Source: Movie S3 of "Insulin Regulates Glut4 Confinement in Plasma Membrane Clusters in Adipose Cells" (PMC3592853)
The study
The authors put a photoswitchable GLUT4 probe into isolated rat adipose cells, follow single molecules by super-resolution TIRF microscopy, and ask how GLUT4 is organised and moves in the plasma membrane and what insulin does to this.

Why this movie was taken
It is one of a set of examples of how individual GLUT4 molecules move. Primary rat fat cells express HA-GLUT4-EOS; a brief 405 nm pulse switches a sparse few EOS tags from green to red emission, so single molecules can be seen with 561 nm excitation. For plasma membrane tracking, switching was done in TIRF mode. One greyscale panel shows the fluorescence, with a cyan track with short red segments drawn on top; the meaning of the red is not stated. Whether this cell had insulin is not stated. Frames are 0.2 s apart, with a printed clock from 0.0 to 38.4 s. Scale bar 1 µm.

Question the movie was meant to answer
How does a single GLUT4 molecule move over tens of seconds, and what type of motion does its track show?

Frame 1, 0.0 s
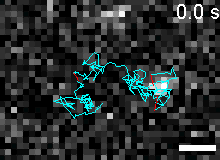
GLUT4, the transporter that carries glucose across the fat cell's surface, is a twelve-helix membrane protein. In unstimulated fat cells most of it is held in intracellular vesicles; insulin drives these to fuse with the plasma membrane, and endocytosis retrieves the transporter. Once in the membrane, GLUT4 can diffuse laterally as single molecules or be held in clusters (PMC10600063) or at endocytic sites, so its motion reports on its surroundings. Here a few EOS-tagged copies were photoswitched in TIRF, which favours molecules in or just beneath the membrane. Whether insulin is present is not stated.

The image labelled 0.0 s already carries the whole path, so it cannot show GLUT4 at the start of tracking. It is probably a finished-track picture placed first. The compact, roughly diffraction-limited spot near one end of the path therefore probably marks a later position, and may be one GLUT4 or a few copies close together.

The path spans about 3.4 µm and alternates between dense tangles, each several hundred nanometres across, and thinner connecting stretches. Temporary confinement would produce that pattern, but free diffusion makes tangles by chance too. The next frames should show how long GLUT4 stays in each region. The differently marked segments remain uninterpreted.

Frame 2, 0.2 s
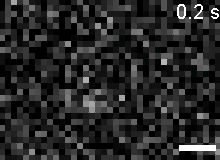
GLUT4 shows no traceable step here, but the tracked molecule may already be emitting weakly. A faint cluster of signal lies within the tangle at one end of the path drawn in the opening picture, spread over several pixels and only modestly above background. A dim EOS tag, a molecule moving during the exposure, or one slightly deeper in the evanescent field would all look like this.

The drawn path and the bright spot of the opening picture are both gone. The two lie about 2 µm apart, and one transporter covering that distance in 0.2 s would need an effective diffusion coefficient of roughly 5 µm²/s, whereas multi-spanning membrane proteins usually diffuse at a few tenths of a µm²/s or less. A jump is therefore very unlikely, and the opening picture is better read as the end of the track than as its beginning. A persistent spot moving in short steps from the faint cluster would show that GLUT4 starts here.

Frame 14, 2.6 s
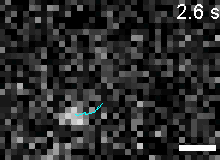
One GLUT4 molecule becomes traceable, first shifting little and then sliding along the membrane. A compact bright spot stands out at 1.0 s, about 0.3 µm from the faint cluster seen at 0.2 s. That weak signal recurs at about the same place at 0.4 s and fades at 0.6 s, so the same molecule was probably emitting dimly before tracking began, although fresh photoswitching or arrival of a vesicle cannot be excluded. From 1.0 to 1.8 s it shifts only about 0.15 µm net; from 1.8 to 2.6 s it covers about 0.5 µm, curving away from its start.

That second leg corresponds to roughly 0.08 µm²/s, plausible for a transporter diffusing in the plasma membrane, so no motor is needed. The spot also dims and broadens, as expected if GLUT4 moves during each exposure, though slight inward movement could do the same. A weak tether may have released it, but chance alone readily produces a pause of less than a second.

The growing path supports my view that the opening picture shows the finished track.

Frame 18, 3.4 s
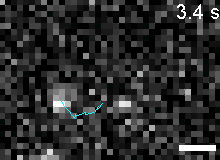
GLUT4 stays mobile but turns sharply, as expected of a transporter wandering in the membrane. It dips about 0.1 µm by 2.8 s, then heads off roughly at right angles to its earlier slide, covering about 0.6 µm by 3.4 s in steps of about 0.15 to 0.23 µm. The step sizes over this interval give a rough diffusion coefficient of 0.04 µm²/s, so thermal motion is enough. Three similarly directed steps can arise by chance; a cytoskeletal boundary might have channelled them, but one turn cannot show that. No renewed confinement is visible.

The molecule's signal spreads out at 3.0 s, then regains a bright core by 3.2 to 3.4 s. This weakens the inward-movement alternative I gave for its earlier dimming; motion blur, EOS flicker and noise are likelier.

A second bright spot at 3.4 s, about 1.7 µm away, may be another GLUT4 copy starting to emit, but needs to persist to count.

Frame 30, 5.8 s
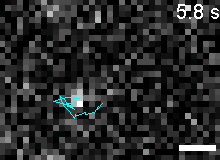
GLUT4 stops making headway and keeps doubling back through a small patch of membrane about 0.7 by 0.35 µm, ending only about 0.5 µm from where it was at 3.4 s. It reverses after 3.8 s, jitters within roughly 0.2 µm from 4.2 to 5.0 s, slips back the other way by 5.4 s, then crosses the patch, about 0.7 µm, by 5.8 s.

This could be transient trapping by cortical actin, a GLUT4 cluster or an endocytic structure. However, at the earlier rates of 0.04 to 0.1 µm²/s, free diffusion would typically give 0.6 to 1 µm of net movement in 2.4 s, so chance backtracking remains enough. The fast final crossing argues against a firm anchor throughout. The transporter's signal nearly fades at 4.2 s and recovers, probably EOS flicker, so the smallest jitter may be position error.

The second spot has gone by 3.8 s, so it does not count as a confirmed GLUT4 copy.

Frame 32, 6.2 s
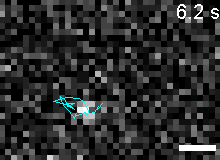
GLUT4 leaves the small patch where it had been doubling back and crosses membrane it visited roughly 4 s earlier, closing a loop in its path. It moves about 0.16 µm by 6.0 s and 0.3 µm more by 6.2 s, curving so that it ends about 0.45 µm from its 5.8 s position. These two steps correspond to a very rough 0.08 µm²/s, within the earlier range, so diffusion is enough and no motor is needed.

The exit shows that whatever slowed GLUT4's progress did not hold it for long, which further weakens firm anchoring there; a brief weak interaction or chance backtracking both still fit. It is now again only about 0.5 µm from where its track began. That could mean a larger corral, perhaps bounded by cortical actin, but a free random walk can also return this close over about 5 s. Its signal stays clear but is spread over several pixels, consistent with movement during the exposure.

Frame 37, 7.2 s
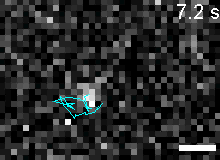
GLUT4 pauses, then turns back almost the way it came. From 6.2 to 6.8 s it stays within roughly 0.15 µm, beside the stretch of membrane it crossed about 4 s earlier. It then steps about 0.25 µm by 7.0 s and about 0.15 µm more by 7.2 s, ending about 0.4 µm from its 6.2 s position.

A brief weak contact, for example with a GLUT4 cluster or cortical actin, may have slowed it, but three successive short steps are common among the steps of a random walker. GLUT4 passed this spot earlier without stopping, which argues against a strong permanent trap there. The largest step alone gives about 0.08 µm²/s, within the earlier range.

The signal stretches at 7.0 and 7.2 s, probably from movement during exposure, although a second nearby copy cannot be excluded. By retracing its path, GLUT4 stays within about 0.5 µm of its start, compatible with a corral but not proof of one.

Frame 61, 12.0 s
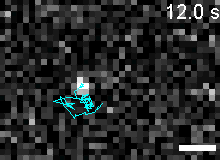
GLUT4 keeps criss-crossing one small patch of membrane and then leaves it. From 7.2 to 10.4 s it stays within about 0.35 by 0.35 µm, whereas free diffusion at 0.04 to 0.1 µm²/s would typically carry it 0.7 to 1.1 µm in that time. Its steps inside the patch still give about 0.03 µm²/s, close to its mobility before, so it is neither anchored nor clearly slowed.

A loose corral of cortical actin, or repeated weak contacts with a GLUT4 cluster, could produce this. However, a free walker of this mobility followed for tens of seconds makes at least one tangle this tight in roughly four cases out of ten, so chance backtracking remains a fair explanation. The dim signal at 8.0 s makes the finest movements there uncertain.

By 11.2 s GLUT4 has moved out over about 0.45 µm into membrane it had not visited, so whatever kept it there was reversible. From 11.2 to 12.0 s it stays within roughly 0.15 µm, and its spot is compact and bright at the end, as expected of a slower molecule still in the membrane. This second pause is too short to call trapping.

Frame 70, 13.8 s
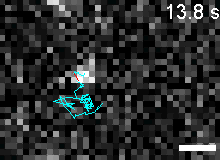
GLUT4 explores new membrane beyond the patch where it lingered, but in mostly small steps. It leaves its brief pause by about 0.15 µm by 12.4 s and a further 0.25 µm by 12.6 s, barely advances until 13.2 s, then drifts sideways about 0.25 µm by 13.8 s. The 0.25 µm step alone gives a very rough 0.08 µm²/s, so diffusion is still enough for it.

Its net shift is only about 0.3 µm in 1.8 s, and since 11.2 s its steps have averaged about 0.12 µm, against about 0.18 µm before. That could be the start of a slower state, for example a weak association with other membrane proteins, though a stretch this short proves nothing. GLUT4 now lies about 0.75 µm from the middle of the earlier patch and has not returned, which weakens the single larger corral I considered.

The first marked segment of the growing track coincides with a weak signal at 12.6 s. It may flag a position bridged across a missed detection, but that is a guess; longer earlier steps were not marked, so step length alone is unlikely to explain it. The broad, bright signal at 13.8 s could include a neighbouring copy.

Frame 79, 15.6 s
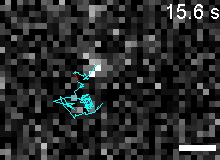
GLUT4 completes its slowest stretch so far and then moves off again. From 13.8 to 15.2 s it shuffles within about 0.15 µm, whereas free diffusion at its earlier 0.04 to 0.1 µm²/s would typically give 0.5 to 0.75 µm. From 11.2 to 15.2 s as a whole its steps average about 0.11 µm, against 0.18 µm before, and much of that may be position error, so its true mobility fell to well below 0.04 µm²/s.

A walker of steady mobility would very rarely stay this slow for 4 s, so a real change of state is likelier here than in the earlier patch, where GLUT4 kept its usual steps. Brief association with a GLUT4 cluster, another protein or cortical actin could slow it; the movie marks none of these. It was not rigidly anchored, because it still drifted over about 0.4 µm in those 4 s.

By 15.6 s it has moved about 0.35 µm in 0.4 s, roughly 0.08 µm²/s, so the slowing was reversible. Its spot is elongated along this path, as expected of motion during exposure. The broad signal at 13.8 s narrows by 14.0 s, so a persistent neighbouring copy looks unlikely.

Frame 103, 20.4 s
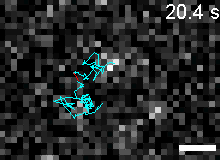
GLUT4 wanders through a new region of membrane without getting far, now with its usual mobility restored after the slow stretch. It moves about 0.35 µm by 16.4 s, turns back about 0.4 µm by 17.2 s, then recrosses its own path and reverses again through 19.6 s. Until then it keeps within about 0.6 by 0.7 µm, roughly three times the area of the patch that held it from 7.2 to 10.4 s. It then covers about 0.7 µm by 20.4 s.

Its steps give about 0.04 µm²/s, as before the slowing and close to the rate inside that earlier patch. Its net shift of about 0.5 µm in 4.8 s is below the roughly 0.9 µm typical of free diffusion at that rate, but a random walk fairly often falls this short. A large, leaky cortical-actin compartment is possible but not required, and firm tethering is unlikely.

A second spot, about 1.7 to 1.9 µm away, is visible at 19.6 s and at 20.2 to 20.4 s in nearly the same place, making it a better candidate for another GLUT4 copy than the one at 3.4 s.

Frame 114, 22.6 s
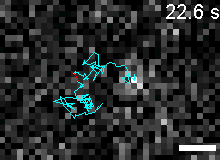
GLUT4 extends its run into new membrane, then loses headway again. Its continued advance carries it beyond the roughly 0.6 by 0.7 µm region where it had wandered until 19.6 s, so any boundary there was leaky. It moves only about 0.1 µm by 20.8 s and 0.3 µm more by 21.2 s. It then turns sharply, moving nearly 0.4 µm before doubling back by 21.6 s. From then to 22.6 s it advances only about 0.35 µm, in short steps across a strip roughly 0.15 µm wide.

The net shift of about 0.7 µm in 2.2 s is close to the 0.6 µm typical of free diffusion at 0.04 µm²/s, and the sharp 0.4 µm step is within reach of it too. Nothing here requires a corral or a weak contact. The haze around its bright core at 22.6 s could be motion blur or another copy.

Weak, intermittent signal near the second spot keeps it a candidate GLUT4 copy, but unconfirmed.

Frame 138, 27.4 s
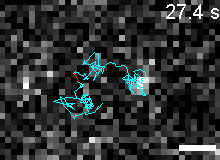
GLUT4 stays mobile but keeps turning back within one area. It slips back by 24.2 s, crosses to the opposite side by 25.0 s, returns by 25.8 s, loops along the far edge at 26.6 s and comes inward by 27.4 s. Each of these later moves covers about 0.3 to 0.5 µm in 0.8 s, giving roughly 0.05 µm²/s, so local mobility is unchanged. Its net shift since 22.6 s is only about 0.2 µm, against about 0.9 µm for free diffusion at 0.04 µm²/s.

Since about 21.6 s it has stayed within roughly 0.6 by 0.7 µm. Permeable actin fences are known to hold potassium channels for a time in cultured cells (PMC5500227), and lively movement inside would fit a fence better than binding to a fixed cluster or endocytic site. But a free walker followed for tens of seconds turns back within an area this small in roughly four cases out of ten, so a fence is possible rather than shown.

A short marked segment appears at 25.6 s, when GLUT4's signal is again weak, which supports my guess that marks bridge missed detections. Other signals come and go about 2 to 2.7 µm away from 24.0 to 26.6 s and 3 to 4 µm away from 25.2 to 27.4 s, probably other GLUT4 copies.

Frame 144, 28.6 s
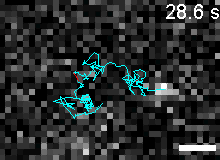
GLUT4 moves out of the patch of membrane where it had wandered for nearly 7 s. It first shifts about 0.15 µm inward by 27.8 s, then comes back about 0.25 µm to the opposite edge by 28.2 s. After little movement at 28.4 s, it is about 0.45 µm farther out, in new membrane, at 28.6 s.

The last step alone gives a rough 0.3 µm²/s, the fastest so far, but diffusion at 0.04 µm²/s produces at least one step this long in about a quarter of tracks lasting tens of seconds. The whole run of about 0.75 µm in 0.8 s is likewise uncommon but not remarkable. If a fence was there, it was leaky, perhaps with a transient gap in cortical actin; a free walker needs none. Release from a fixed binding site fits least well, because GLUT4 was mobile before it left.

GLUT4's signal is weak at 28.4 s, making the timing of the step uncertain. Another copy lighting up nearby cannot be excluded, but the patch losing its bright signal as the new spot appears favours one moving molecule.

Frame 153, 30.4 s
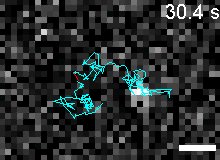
GLUT4 turns round and goes back into the patch it has just left. It edges about 0.15 µm farther out by 28.8 s and turns aside about 0.2 µm by 29.2 s. It then heads back almost along its exit path, reaching the patch edge at 29.8 to 30.0 s and lying inside its lower margin by 30.4 s.

The return covers about 0.7 µm in 1.2 s, roughly 0.1 µm²/s, so diffusion is enough and no motor or endocytic retrieval is needed. Random walkers often revisit places they have just left; following nearly the same line twice could also mean a channel between cortical-actin barriers, but one return cannot show that. Such easy re-entry suggests that any fence there is open or incomplete, and it is just as expected if there is no fence at all.

GLUT4's signal is split at 29.6 s, probably from movement and noise, but its stepwise shift inward, with nothing persisting outside, strengthens the one-molecule reading.

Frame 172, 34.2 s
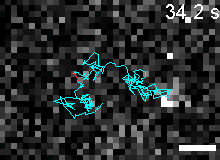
GLUT4 leaves the patch again on the same side as before, so its two excursions now look like repeated visits to connected membrane. From 30.4 to 32.4 s it lingers in the lower part of the patch, reaching its margin or just beyond by 31.2 to 31.6 s and then coming back. It crosses outward about 0.3 µm by 33.0 s, hardly moves until 33.6 s, then travels another 0.4 µm to reach the far end of its earlier excursion by 34.2 s.

These crossings give roughly 0.04 and 0.08 µm²/s, and the net shift of about 0.75 µm is what free diffusion at 0.04 µm²/s typically produces in this time. Diffusion is therefore enough. GLUT4 swings to both sides of its former path, across a strip about 0.4 µm wide, which weakens the narrow channel I suggested at 30.4 s. A larger, irregular compartment with leaky cortical-actin borders remains possible, but two visits could be chance.

Its signal is faint at 34.0 s and bright again at 34.2 s, making the last step uncertain.

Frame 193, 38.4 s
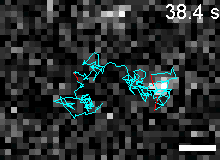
GLUT4 remains mobile yet gains little ground, circling through about 0.7 by 1.15 µm around its earlier excursions. It swings about 0.5 µm to one side by 34.6 s, is back about 0.35 µm at 34.8 s, and shifts inward by 36.4 s. It then crosses about 0.4 µm by 37.0 s, moves 0.3 µm more by 37.6 s and returns about 0.5 µm by 38.4 s. Its steps give roughly 0.065 µm²/s, so it is at least as mobile as before. Its net shift of about 0.4 µm, against about 0.8 µm for free diffusion at 0.04 µm²/s, is within chance.

Two marked segments appear, at 34.8 and 36.6 s, when the signal is weak, so marks probably bridge missed detections. The first ends the swing that reached the place where a second spot shone at 19.6 to 20.4 s. A brief switch to that copy, or passage beside it, cannot be excluded.

The final spot and full path are those of the opening picture. Overall GLUT4 ends about 1.7 µm from its start, versus about 2.5 µm typical at 0.04 µm²/s, which is ordinary for a random walk. The track is best described as free lateral diffusion, with one stretch, 11.2 to 15.2 s, that was unusually slow. The tangles alone do not show confinement, no motor is needed, and one molecule cannot establish insulin's effect.

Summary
GLUT4 lets glucose into the fat cell only while it sits in the plasma membrane, where lipids, protein partners and the cortical cytoskeleton can affect its diffusion. One GLUT4, probably a single copy, was followed here from about 0.8 to 38.4 s; the 0.0 s image repeats the last frame. It slid away from its start (1.8 to 3.4 s), backtracked, and criss-crossed a 0.35 by 0.35 µm patch (7.2 to 10.4 s) with nearly its usual steps. From 11.2 to 15.2 s it moved unusually slowly. It then wandered until 19.6 s, ran into new membrane (to 21.2 s), turned back within about 0.65 by 0.7 µm (21.6 to 28.4 s), left, returned by 30.4 s, left again by 33.0 s, and circled nearby until the end. Apart from the slow stretch, its mobility stayed near 0.04 µm²/s.

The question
The track is best described as free diffusion, a random walk. Mean squared displacement grows in proportion to time over the first second, at about 0.04 µm²/s. At 5 s it is about 0.48 µm², against 0.8 expected, within the spread of single free tracks. The net shift of 1.7 µm, against 2.5 expected, is ordinary too. Each tangle, judged by its compactness, appears somewhere in about four in ten free walks of this length, and both in about two in ten, so they do not show confinement, although weak or brief confinement cannot be excluded. Nothing needs a motor. A clearly confined GLUT4 in the companion movie of a molecule inside a cluster stays within about 0.6 by 0.4 µm for some 18 s and hardly widens after 5 s; this one spreads at least 1.2 µm in any 15 s and 3.3 µm in all. The two tracks are drawn in different styles, which may mark motion class, but no key is given. Missed detections, probably the marked segments, leave identity slightly uncertain. One track cannot show how common this motion is, or insulin's effect.

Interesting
1. GLUT4's steps shrank from about 0.18 to 0.11 µm between 11.2 and 15.2 s and then recovered. A free walk of steady mobility shows so slow a 4 s stretch in fewer than 1 in 100 tracks, so it may have briefly joined a slower partner or a cluster; GLUT4 is known to exist both as stationary clusters and as mobile single molecules (PMC10600063). Confidence is low to moderate, because the stretch was picked afterwards. Tracking over an image of GLUT4 clusters would test this.

2. GLUT4 re-entered the patch it had left (28.6 to 30.4 s), then went out the same way (by 34.2 s). Leaky actin fences hold potassium channels in other cells (PMC5500227), but chance returns suffice here. Confidence in a fence is low. Mapping many tracks over the same membrane, with and without actin disruption, would show whether borders persist.

3. GLUT4 remained detectable near the surface for about 37 s, and its slow stretch did not end in lasting loss. Slowing therefore need not commit it to endocytosis. Confidence is moderate, limited by possible copy switching. Tracking alongside clathrin and a pH-sensitive surface tag, with and without insulin, would test this.

